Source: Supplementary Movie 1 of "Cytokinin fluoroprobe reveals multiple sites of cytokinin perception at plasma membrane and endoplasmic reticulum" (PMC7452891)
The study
The authors ask where in Arabidopsis root cells the plant hormone cytokinin is perceived. They use a fluorescent cytokinin probe and, separately, stable transgenic plants carrying the cytokinin receptor CRE1/AHK4 fused to GFP, and compare the signals with organelle markers in different root cell types.

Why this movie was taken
To follow the receptor over time in a developing lateral root primordium, a site of actively dividing cells. The plant expresses CRE1/AHK4-GFP from the constitutive 35S promoter; the paper notes that expression in primordia is relatively weak. The primordium is at stage II and was followed for 6 h. Left panel: a purple-to-orange intensity colour scale, taken to be the GFP signal (brighter = more signal). Right panel: greyscale, apparently transmitted light of the same field. Printed labels Pe, En and Co are not explained but probably mean pericycle, endodermis and cortex. The clock reads hh:mm, 00:00 to 06:00; 19 frames, so about 20 min apart if evenly spaced. White arrows may be author annotations. No scale is given.

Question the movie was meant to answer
Where in the cells of a developing lateral root primordium is the CRE1/AHK4-GFP signal found, and does its distribution change over time?

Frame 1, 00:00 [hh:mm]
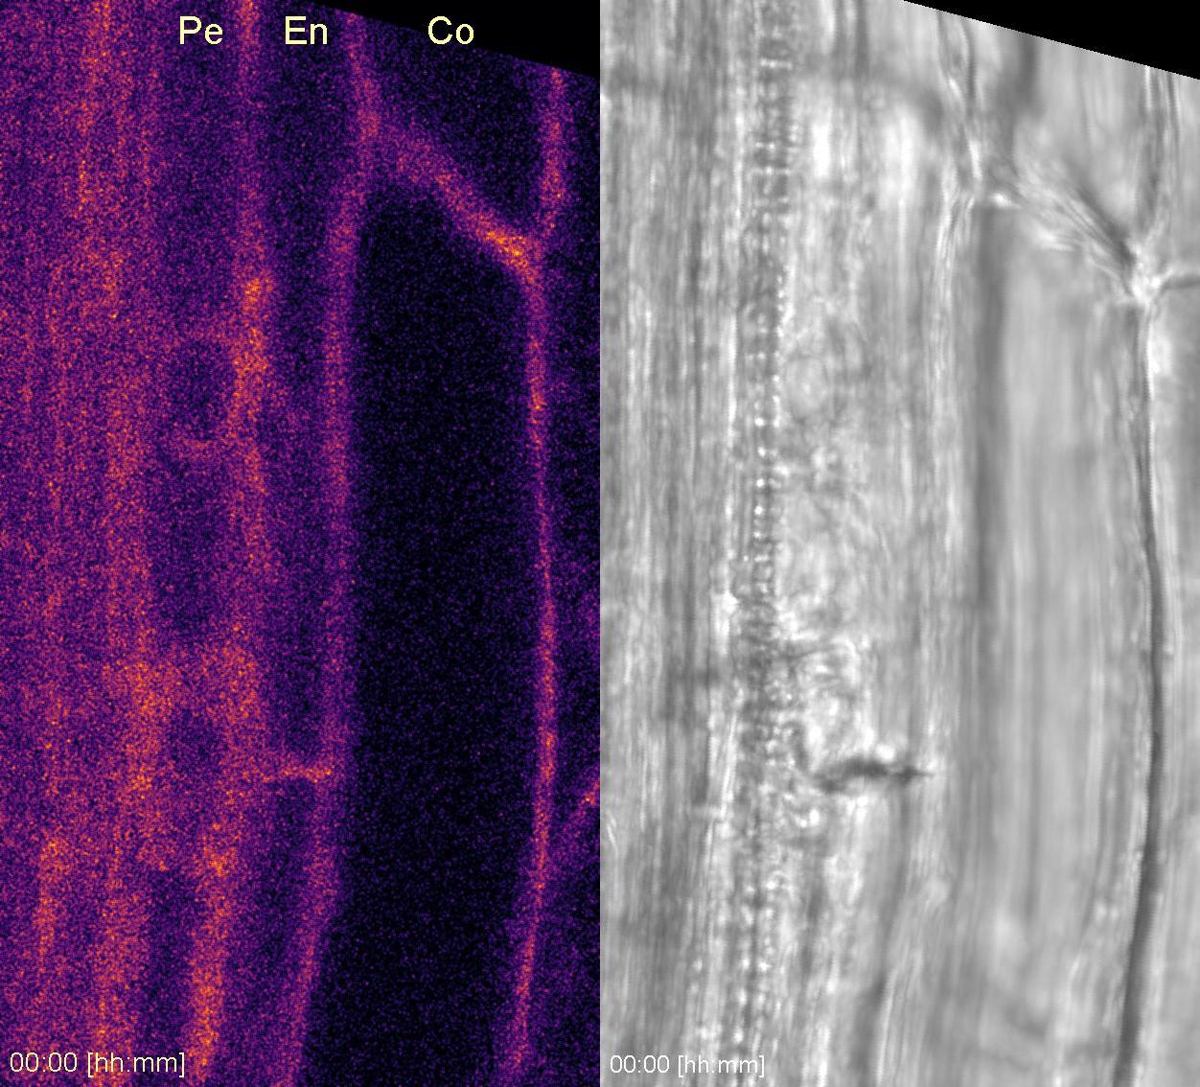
A lateral root is being founded deep inside the parent root. Pericycle cells beside the xylem, whose ladder-like wall thickenings show in transmitted light, re-enter division. By stage II, as known from other work, divisions parallel to the root surface start to make two layers that must later push out through endodermis and cortex; in this optical section I see only one cell between stele and endodermis and no lengthwise wall, so that step may be incomplete here. In other work, cytokinin opposes auxin in this programme and inhibits the founder-cell divisions (PMC6387363). CRE1/AHK4 is a membrane histidine kinase that binds cytokinin and passes phosphate through carrier proteins to nuclear response regulators. Whether it senses hormone inside the ER or outside the cell at the plasma membrane depends on where it sits, and dividing cells may differ from mature ones.

At the start, the receptor-GFP is weak and grainy. The large cortical cell carries it only as a thin rim, because its vacuole fills the interior; there, plasma membrane and cortical ER cannot be separated. The primordium cells, richer in cytoplasm, hold diffuse internal signal around darker oval areas, probably nuclei, one with a faint rim that would fit ER and nuclear envelope. Signal is stronger along the pericycle–endodermis boundary and crosses the endodermal file at one transverse end wall. Because 35S drives expression, the pattern reports protein location rather than native gene activity, and some haze may be autofluorescence.

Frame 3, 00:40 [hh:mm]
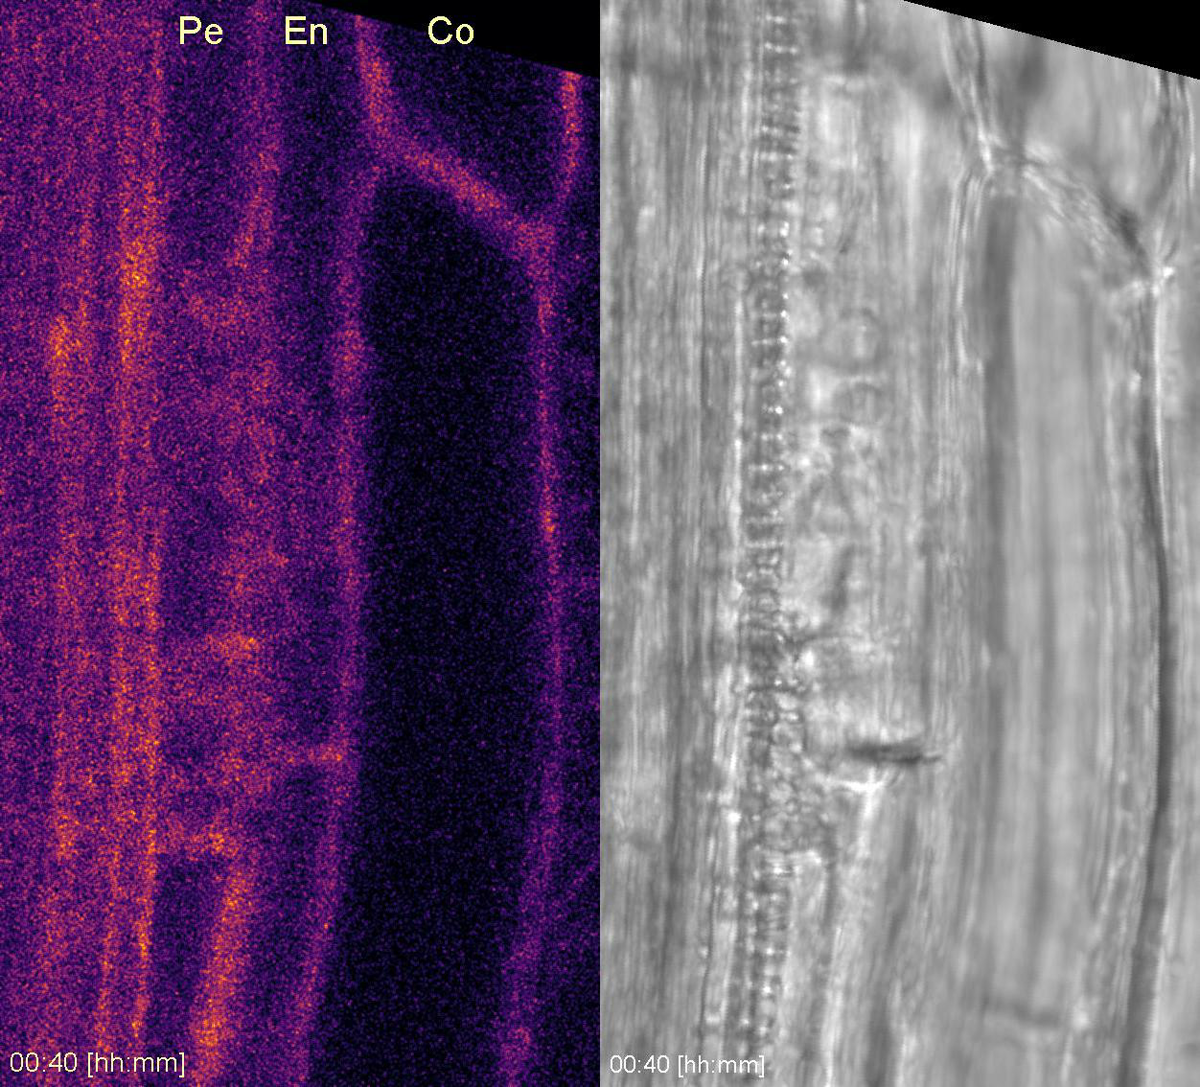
One primordium cell may be entering mitosis. Its oval nucleus, rimmed by receptor at 00:00 and 00:20, loses both the dark centre and the rim by 00:40, as expected when the nuclear envelope breaks down and its membranes merge with the ER. The optical section does shift a little, since the xylem thickenings sharpen and the stele strands change, but a second nucleus-like oval, toward the end of the primordium where the endodermal end wall lies, stays as dark as before. Loss of focus alone is therefore a less likely explanation, although the nucleus could have moved out of the plane. No new wall is visible, and the primordium has not clearly bulged outward.

CRE1/AHK4-GFP now appears as patchy signal through the primordium cytoplasm, fitting an extensive internal membrane pool such as ER. The previously stronger pericycle–endodermis boundary is less distinct along the primordium, so that enrichment may have depended on the plane. A transverse boundary at one end of the primordium is clearer, separating cytoplasm-rich cells from a pericycle neighbour with a dark, probably vacuolated interior. It was already visible at 00:20 and is probably an existing end wall. The endodermal end wall keeps its signal, but plasma membrane and cortical ER remain unresolved there.

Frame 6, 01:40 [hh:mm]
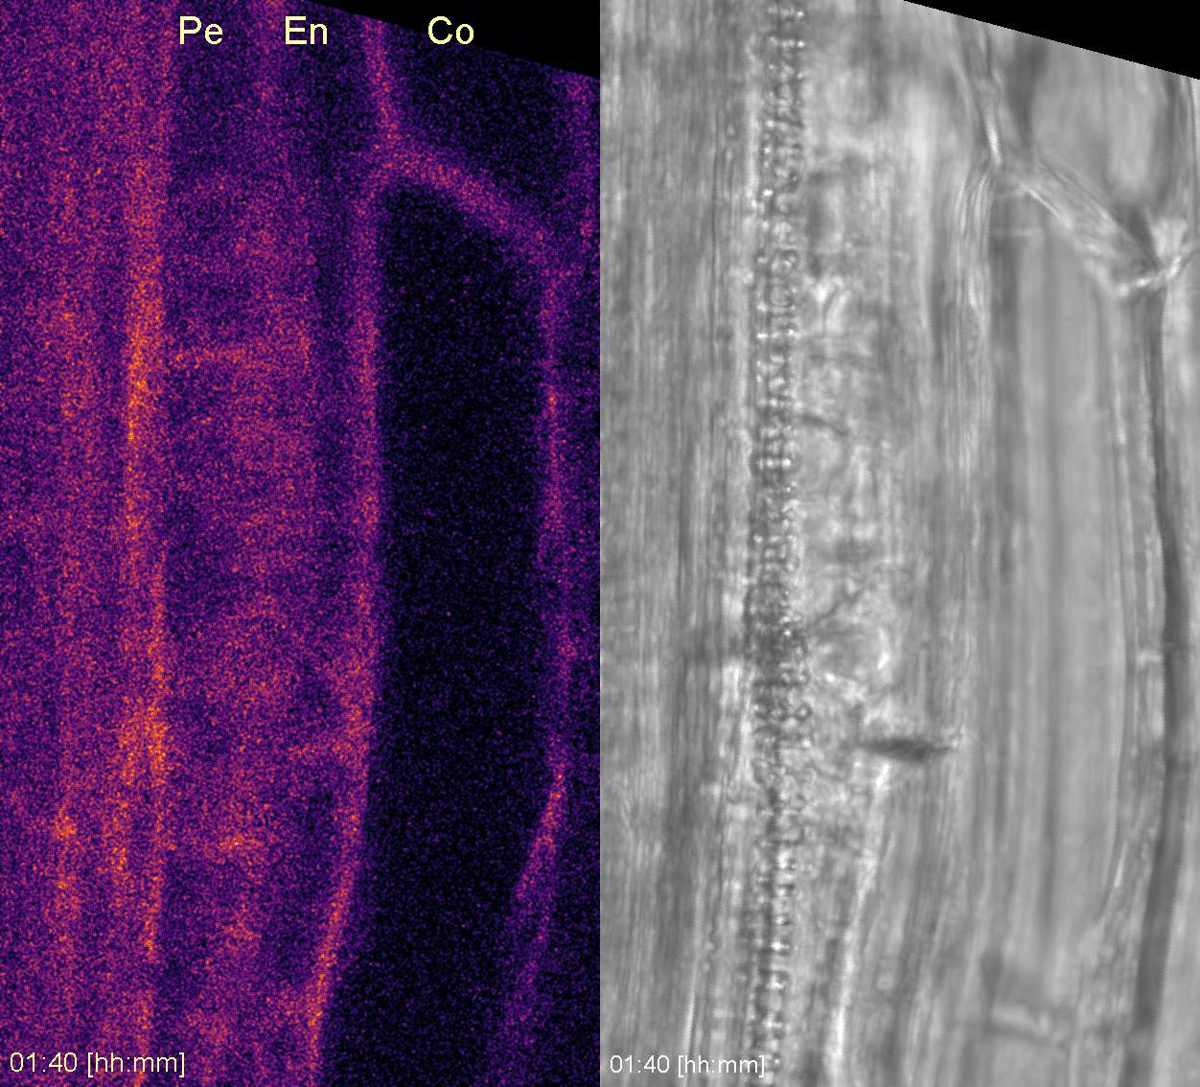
A primordium cell completes cytokinesis across its file, with CRE1/AHK4-GFP concentrating at the new cell plate. At 01:00 a thin, bright transverse line (arrowed) spans the pericycle file where none was visible at 00:40, at the place where the nucleus lay at 00:20 before it was lost from view. The line weakens and looks less sharp by 01:20, but persists at 01:40 in the same place. A ring-shaped signal lies on one side of it at 01:00 and on the other at 01:20, fitting ER and nuclear envelope around the two daughter nuclei, although they are not both clear at once. Chromosomes are not labelled, but the sequence of lost nucleus, bright plate and flanking nuclei makes an old wall drifting into focus unlikely.

Plant cells divide by fusing secretory vesicles into a cell plate, which becomes the new wall and its plasma membranes. The receptor could arrive with those vesicles, or within ER gathering at the plate: in other Arabidopsis roots, ER-resident SMT2-GFP moves to the division plane independently of vesicle delivery (PMC11275053). This movie cannot separate the two. The older end walls hold their positions, and the diffuse internal pool remains, so only part of the receptor concentrates at the plate.

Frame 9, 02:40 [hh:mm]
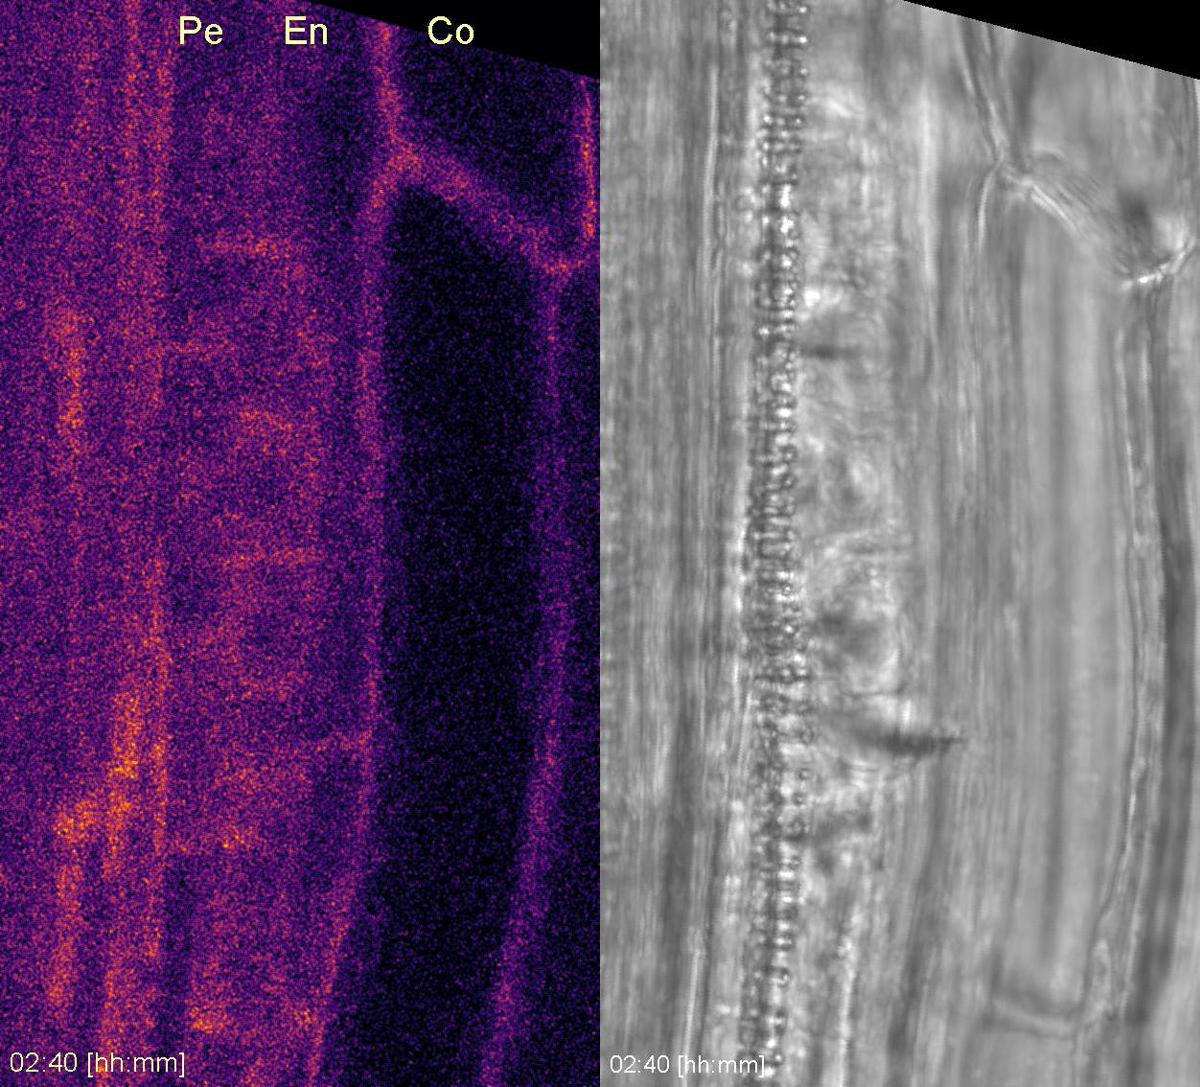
The primordium is widening outward at its neighbours' expense. By 02:40 it spans roughly a third more distance from the xylem than at the start, while the cortical cell beside it is nearly a tenth narrower and the endodermis between them looks thinner. Cortical narrowing appears in transmitted light as well, and the change is gradual, which fits radial growth; a drifting plane through the dome could still account for part of it.

Along the primordium, CRE1/AHK4-GFP marks more transverse partitions. One becomes visible in the outer part, beside the endodermis, at 02:00 and stays in place at 02:20 and 02:40, with a darker oval and patchy bright rim in the cell on each side, probably nuclei wrapped by receptor-bearing nuclear envelope and ER. These could be daughters of a recent division, but the line never shows the brief burst of receptor seen at 01:00, so an existing wall brought into focus is at least as likely. A further line, nearer the end away from the endodermal end wall, is short at 02:20 and longer at 02:40, and its origin is equally open.

The 01:00 partition is now shorter and fainter. The receptor may be diluted or retrieved as the plate matures, but a focus shift would look similar. The internal pool persists.

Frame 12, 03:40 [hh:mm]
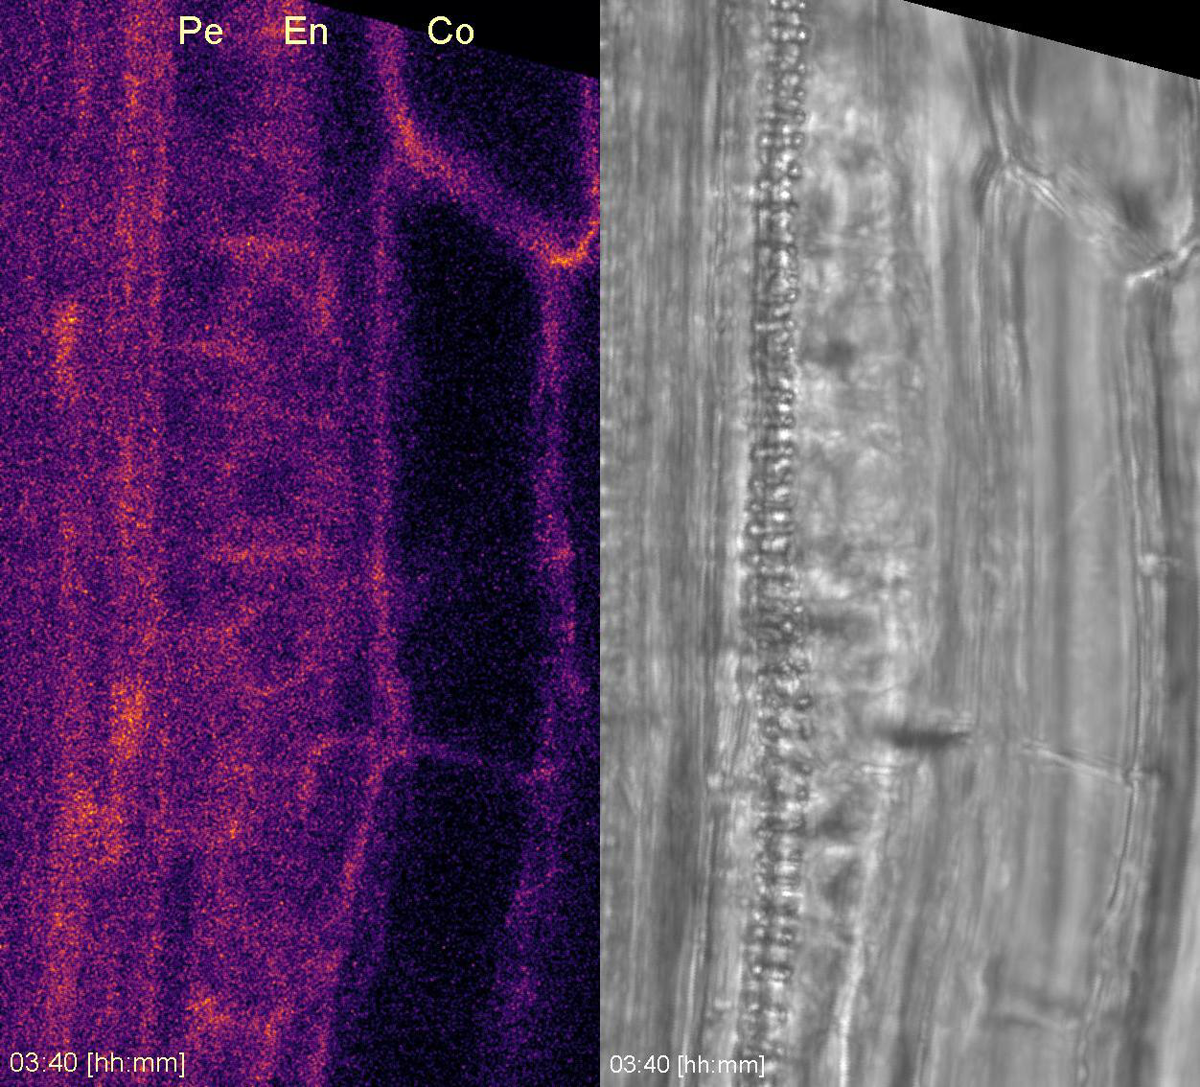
The neighbouring cortical cell has probably reorganised its cytoplasm. At 03:40 a thin, receptor-bearing bridge spans its vacuole, visible also in transmitted light but absent from both views at 03:20. A transvacuolar strand, drawn out along actin, can form this fast and would carry ER, so its CRE1/AHK4-GFP would point to an internal pool rather than plasma membrane. A cell plate is less likely, because I see no nucleus or broad cytoplasmic raft in the vacuole beforehand, but an early stage out of focus, or an existing wall entering the plane, remains possible. The cytoplasmic rim thickens locally on the cortical cell's inner side at 03:20, then near the bridge at 03:40, fitting cytoplasmic movement.

In the primordium, both transverse partitions seen at 02:40 hold their positions, though their brightness fluctuates. This supports real cell boundaries that retain receptor for at least an hour. Nucleus-like ovals and diffuse internal signal persist, without clear new divisions. The primordium keeps widening, and the cortical cell is now about 15% narrower than at the start, so growth continues between divisions.

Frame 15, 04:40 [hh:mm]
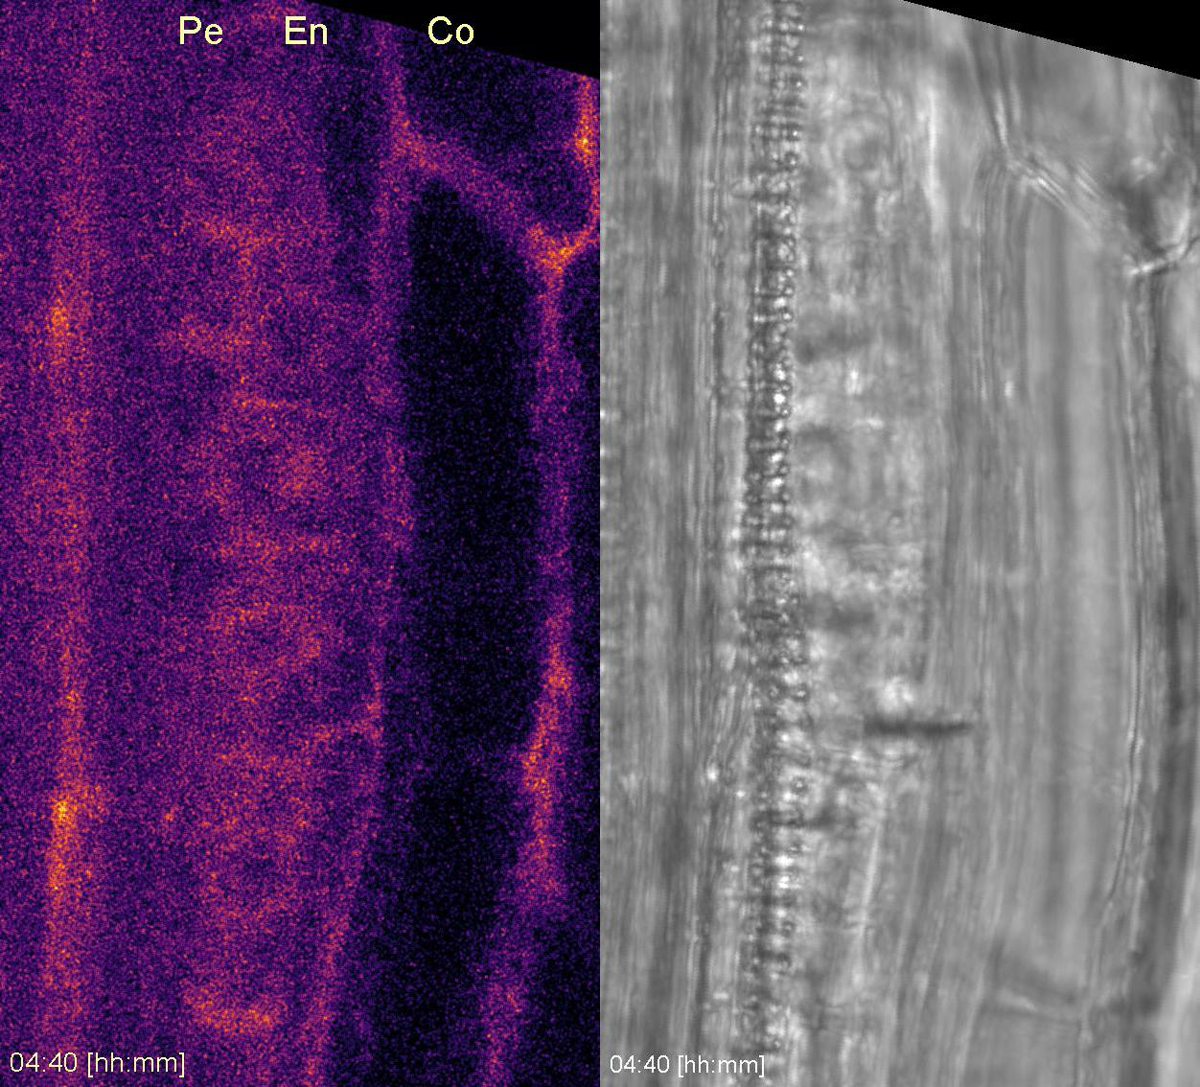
The cortical cell's bridge was a short-lived transvacuolar strand: it is gone from both views by 04:00, which argues strongly against a cell plate or wall. A finer oblique strand shows lower in the same cell at 04:00, and by 04:40 the outer cytoplasmic rim has thickened. Cytoplasm is being redistributed around the vacuole, probably along actin, and carries receptor-bearing membrane, presumably ER.

In the primordium, CRE1/AHK4-GFP outlines a nucleus as a nearly complete ring at 04:00, again fitting receptor in nuclear envelope and perinuclear ER. By 04:40 this nucleus and that of the adjoining cell have both lost their even, round outline: one has shrunk to a flattened crescent and the other is partly filled by signal, while a third nucleus nearby remains a clear dark oval. Two neighbouring cells may therefore be entering mitosis together, though focus varies and chromosomes are unlabelled.

The receptor also marks a lengthwise boundary between transverse walls at 04:00 and 04:40, beside the third nucleus, so two layers exist at least there. Another transverse line in the outer layer becomes clearer by 04:20 and persists at 04:40; it may be a maturing partition. The older partition below it stays in place, so the receptor continues to occupy both internal membranes and cell boundaries.

